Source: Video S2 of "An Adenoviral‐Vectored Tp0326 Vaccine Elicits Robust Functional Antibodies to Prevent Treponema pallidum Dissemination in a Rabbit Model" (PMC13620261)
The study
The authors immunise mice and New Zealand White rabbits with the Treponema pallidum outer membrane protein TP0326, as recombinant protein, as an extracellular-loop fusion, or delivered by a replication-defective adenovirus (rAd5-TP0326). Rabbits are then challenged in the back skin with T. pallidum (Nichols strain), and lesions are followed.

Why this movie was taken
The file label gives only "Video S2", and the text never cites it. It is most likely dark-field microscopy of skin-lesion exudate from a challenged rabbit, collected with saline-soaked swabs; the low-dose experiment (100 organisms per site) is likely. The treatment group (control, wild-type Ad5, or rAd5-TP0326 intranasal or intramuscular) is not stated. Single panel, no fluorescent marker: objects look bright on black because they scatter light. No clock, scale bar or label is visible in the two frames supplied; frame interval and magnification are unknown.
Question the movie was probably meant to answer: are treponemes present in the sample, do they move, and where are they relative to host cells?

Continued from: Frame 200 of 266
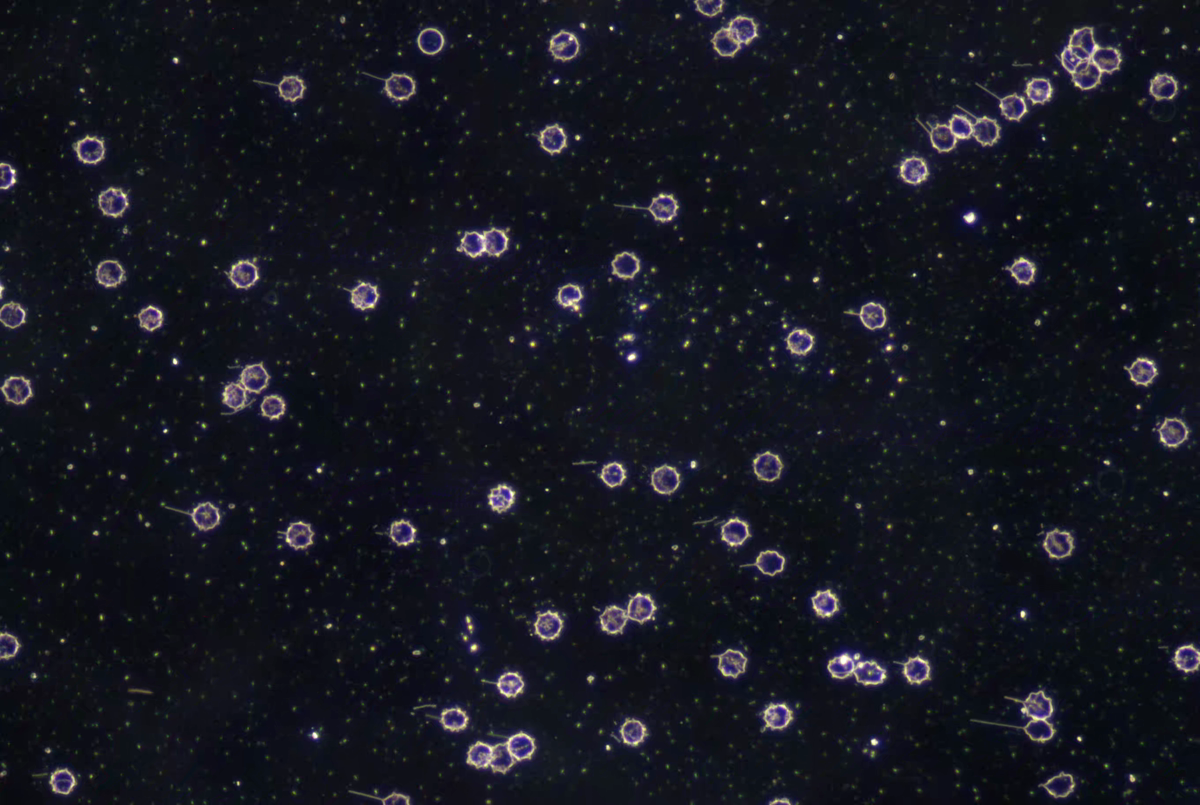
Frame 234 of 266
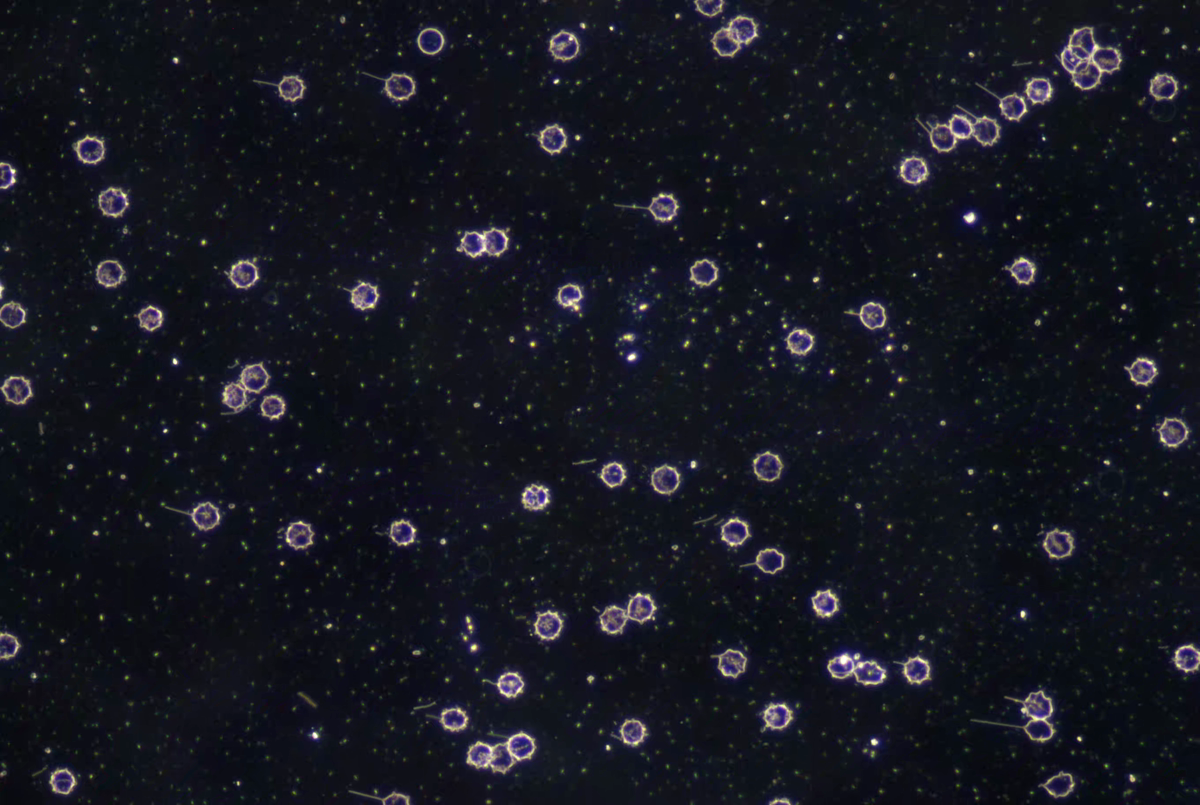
The flow fades late in this interval, and the free filament slows with it. Both drifting erythrocytes and the filament end at roughly half their starting pace, although they are far apart and ride at different speeds, covering about 2.8, 1.2 and 6 cell diameters. A swimming *T. pallidum* would add a speed of its own, so this proportional slowing favours passive drift. The filament also swings from along the current to about 40–50° off it, as a rod tumbling in shear would. A living treponeme that adds little progress remains possible, since *T. pallidum* swims at only about 2 µm/s in liquid (PMC7225975).

The faster erythrocyte briefly hesitates beside the debris patch while the slow cell and filament continue, probably because its membrane catches there. It then crosses the patch freely. A second short filament appears at the upstream edge and turns across the flow.

As the current fades, several strand-held cells again shift slightly upstream, repeating the elastic recoil of the earlier lull. Beside another stationary erythrocyte, the upper of two short strands has parted from the rim and tilts away, yet that cell stays put. Strands therefore hold some cells but not others. None visibly swims upstream.

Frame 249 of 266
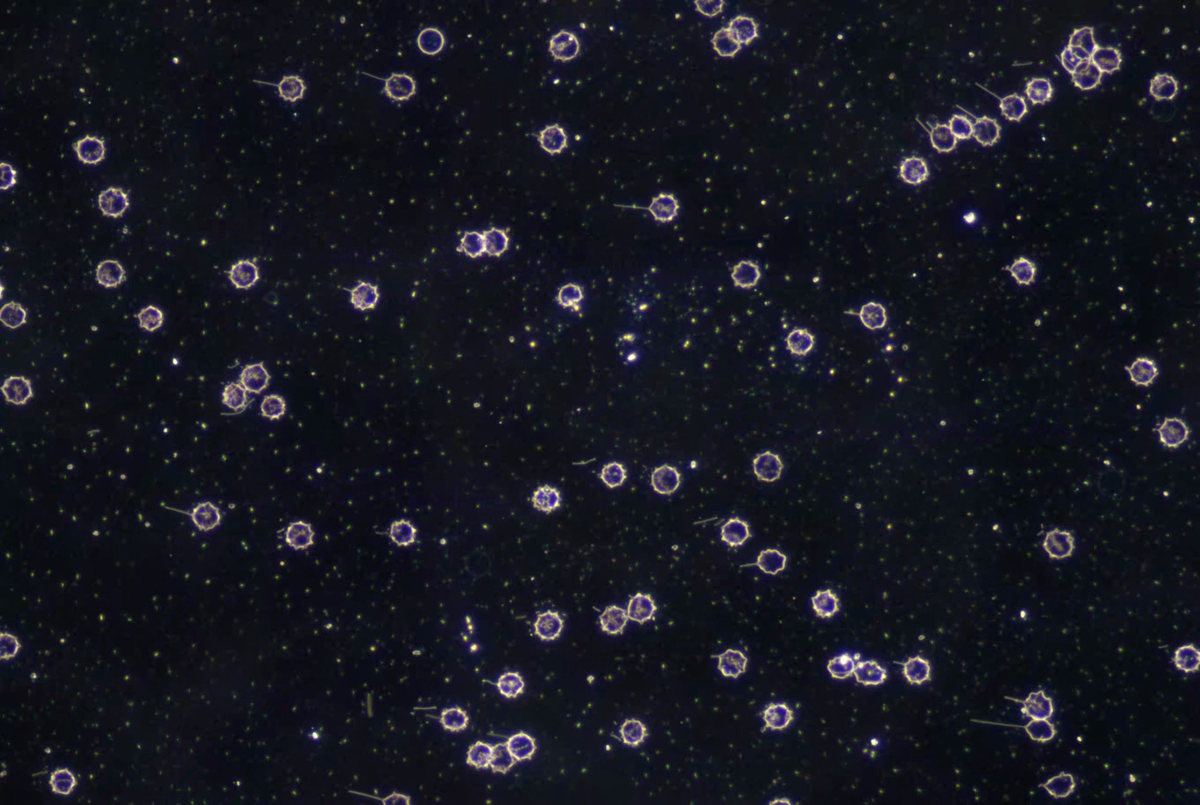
The current picks up again, and it carries both kinds of free object along with it. The faster erythrocyte covers about 1.5 diameters and the free filament about 2.2, each speeding up by half or more after the first part of the interval, while the slow cell creeps about 0.4. This shared acceleration, like the shared slowing before it, favours passive drift. The filament outpaces the faster cell by only about 1.5-fold, however, down from about 2-fold, so it may have sunk into slower fluid, or the erythrocyte may be freer now that it has left the debris patch.

The filament also bows into an arc mid-drift, then straightens as it turns fully across the flow, while the second short filament swings from across the flow to along it. Flexible rods tumbling out of step in shear would do this. The bowing suits a pliable *T. pallidum* cell, but does not show flagellar activity. Anchored filaments only tilt or bow slightly, and none swims upstream.

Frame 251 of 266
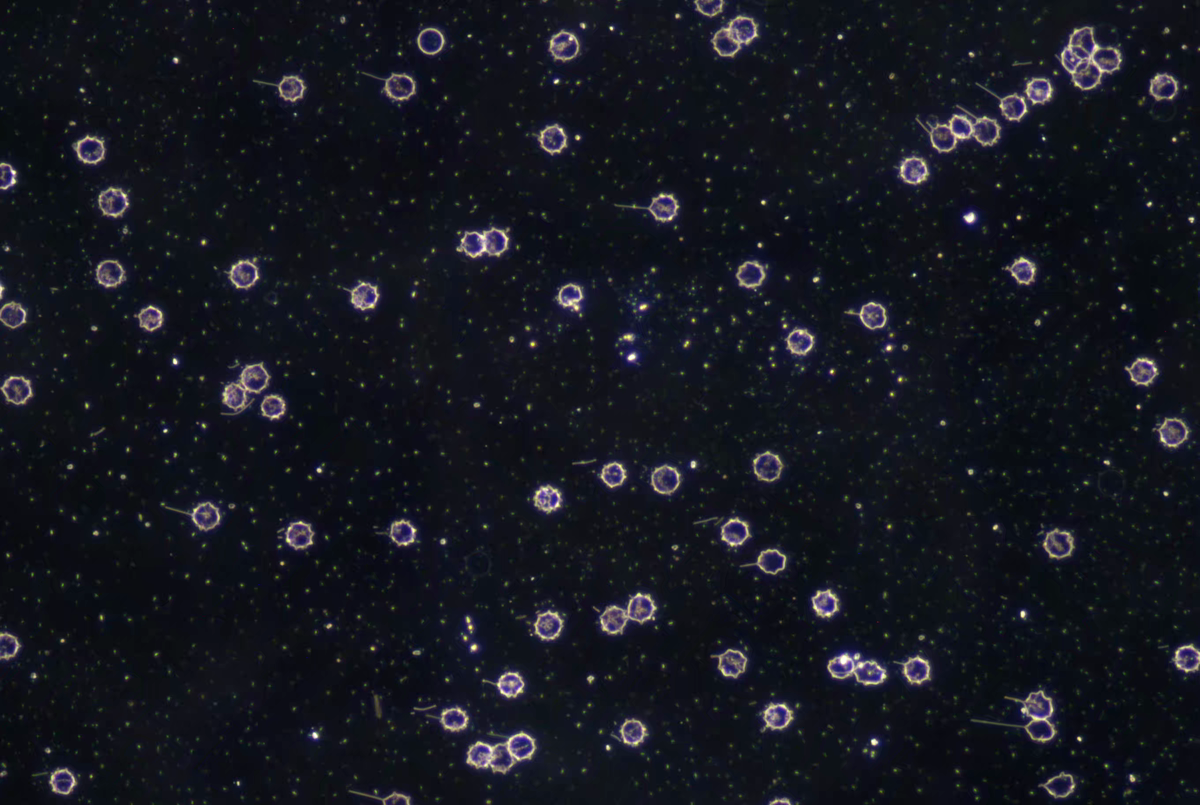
The system barely changes over these two frames, and the flow continues at nearly the same pace. The faster loose erythrocyte drifts about 0.2 diameter and the free filament about 0.3, so the filament still outpaces it by roughly 1.5-fold, as expected if both are carried at different heights in sheared fluid. The slow erythrocyte hardly moves, consistent with near-wall drag or weak adhesion.

The free filament starts to tip away from lying straight across the current, and the second short filament also tilts slightly as it moves downstream. Both fit continued tumbling. One anchored filament beside a stationary erythrocyte becomes slightly straighter while another, beside a different cell, bends near its middle; both stay in place. Opposite changes at once argue against a single change in drag, but fit thermal bending as well as flexing by *T. pallidum*, so they add no clear evidence of motility. The other cell-borne strands hold their upstream direction, and none swims upstream.

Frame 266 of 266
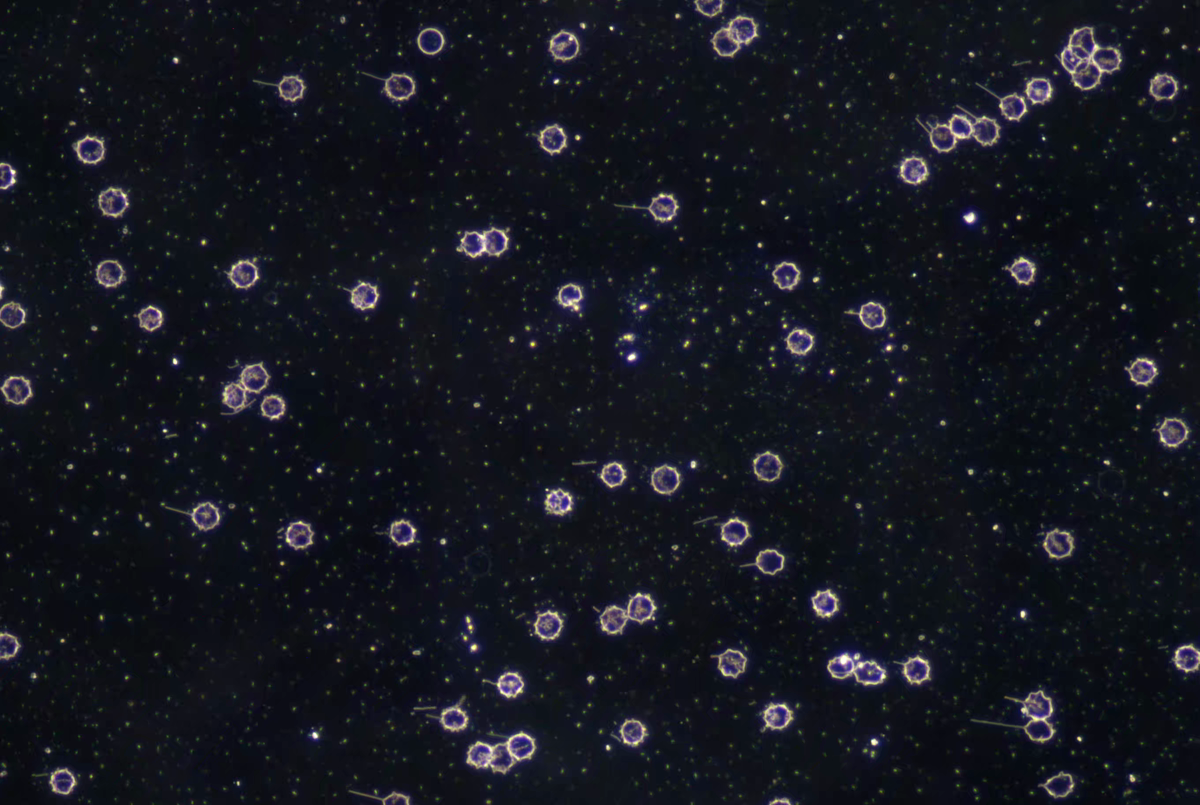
The flow lulls once more and partly recovers. The faster erythrocyte slows to a fraction of its pace, then moves off again, covering about 1.3 diameters overall. The slow cell covers about 0.4, mostly before the lull, and barely creeps afterwards, so surface adhesion may be holding it as well.

The free filament also slows mid-interval as it crosses the strands beside a stationary erythrocyte, passing over or under them without snagging for long. It ends at that cell's rim, nearly three diameters downstream of its start. The erythrocytes slow at the same time, so fading flow accounts for much of its delay; whether it has attached to the rim I cannot tell. The second short filament drifts about 2.6 diameters and ends nearly along the current, as a tumbling rod could.

Several strand-held erythrocytes again shift upstream as the flow drops, by up to about 0.04 diameter, while strandless cells do not. This third repeat makes an elastic link to those cells likely, either a membrane tether or a filament pulling on the membrane. The movie ends with filaments that are plausible *T. pallidum*, but with no upstream swimming or resolved coils to prove identity or motility.

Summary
Rabbit erythrocytes, probably swabbed into lesion exudate, sit mostly stuck to glass while saline flows past. Nearly all are already spiculated echinocytes in frame 1 and remain so, probably because of preparation. Four loose cells drift downstream at different speeds, probably set by height above the glass and brief adhesion; one stopped outright from about frame 39 to 67. Shared speed changes show that flow dropped near frame 38, was weakest around frames 61–66, recovered by frame 87, and faded again near frames 230 and 260. Between frames 19 and 20 the recording probably skips. Loose cells struck stationary ones around frames 20–34, 137–160 and 160–182; each slid past and separated, so cell-to-cell adhesion is weak.

Thin filaments, plausibly *Treponema pallidum*, behave in two ways. Many stay beside or joined to stationary erythrocytes, pointing upstream and sometimes bending. Others drift and tumble, often faster than erythrocytes, as passive rods in shear would. One was carried across the field from frame 1 to about 181, lingering at an erythrocyte cluster around frames 136–166 without being captured. *T. pallidum* swims by rotating periplasmic flagella, but no filament visibly moved upstream, and I could not separate flagellar flexing from flow or thermal bending.

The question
The movie answers this partly. Filaments of plausible treponemal length are present from frame 1, but their coils are unresolved, so their identity is probable at best for the free ones and uncertain for cell-borne strands. Their location is clearer: many touch or lie beside erythrocytes, and some are free, as in frames 1, 34, 175 and 266. Contact does not prove binding: strands parted from their cells by frame 27, at frames 66–67 and between frames 200 and 234, and those cells stayed put.

Motion is visible, but motility is not established. Bending in frames 98 and 175 is suggestive, whereas the drifting filaments quicken and slow with the erythrocytes and need no swimming. Fresh lesion treponemes normally rotate vigorously and advance within hours of collection (PMC12413778); that is not seen here, though flow and resolution could hide it. With the treatment group unstated, the movie cannot show a vaccine effect.

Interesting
1. The cell-borne strands may be of two kinds. Some part from their cells yet keep their length, which moderately favours attached treponemes. Others join erythrocytes drawn to a point, and these cells recoil slightly upstream whenever flow drops (frames 61–66, 229–238, 258–266). That elastic link could be a membrane tether, which red cells on glass form under shear (PMC8228733), or a treponeme pulling on soft membrane. Anti-treponemal antibody with an erythrocyte membrane dye, plus uninfected exudate, would separate these.

2. Some anchored filaments become wavy or bowed, then straighten (frames 98, 175), and a drifting one bows around frame 243. Flexibility is fairly certain; flagellar activity is not, and I found no clear rhythm in the bending. Stopping the flow and comparing live with killed treponemes at higher magnification and known frame rate would test it.

3. One erythrocyte stays smooth and stationary while its neighbours are crenated. It may differ in membrane lipid, cell age or glass contact; the difference is clear, its cause a guess. Adding albumin, which can reverse some echinocyte formation (PMC12651043), or comparing plasma with saline and coated with bare glass would help.

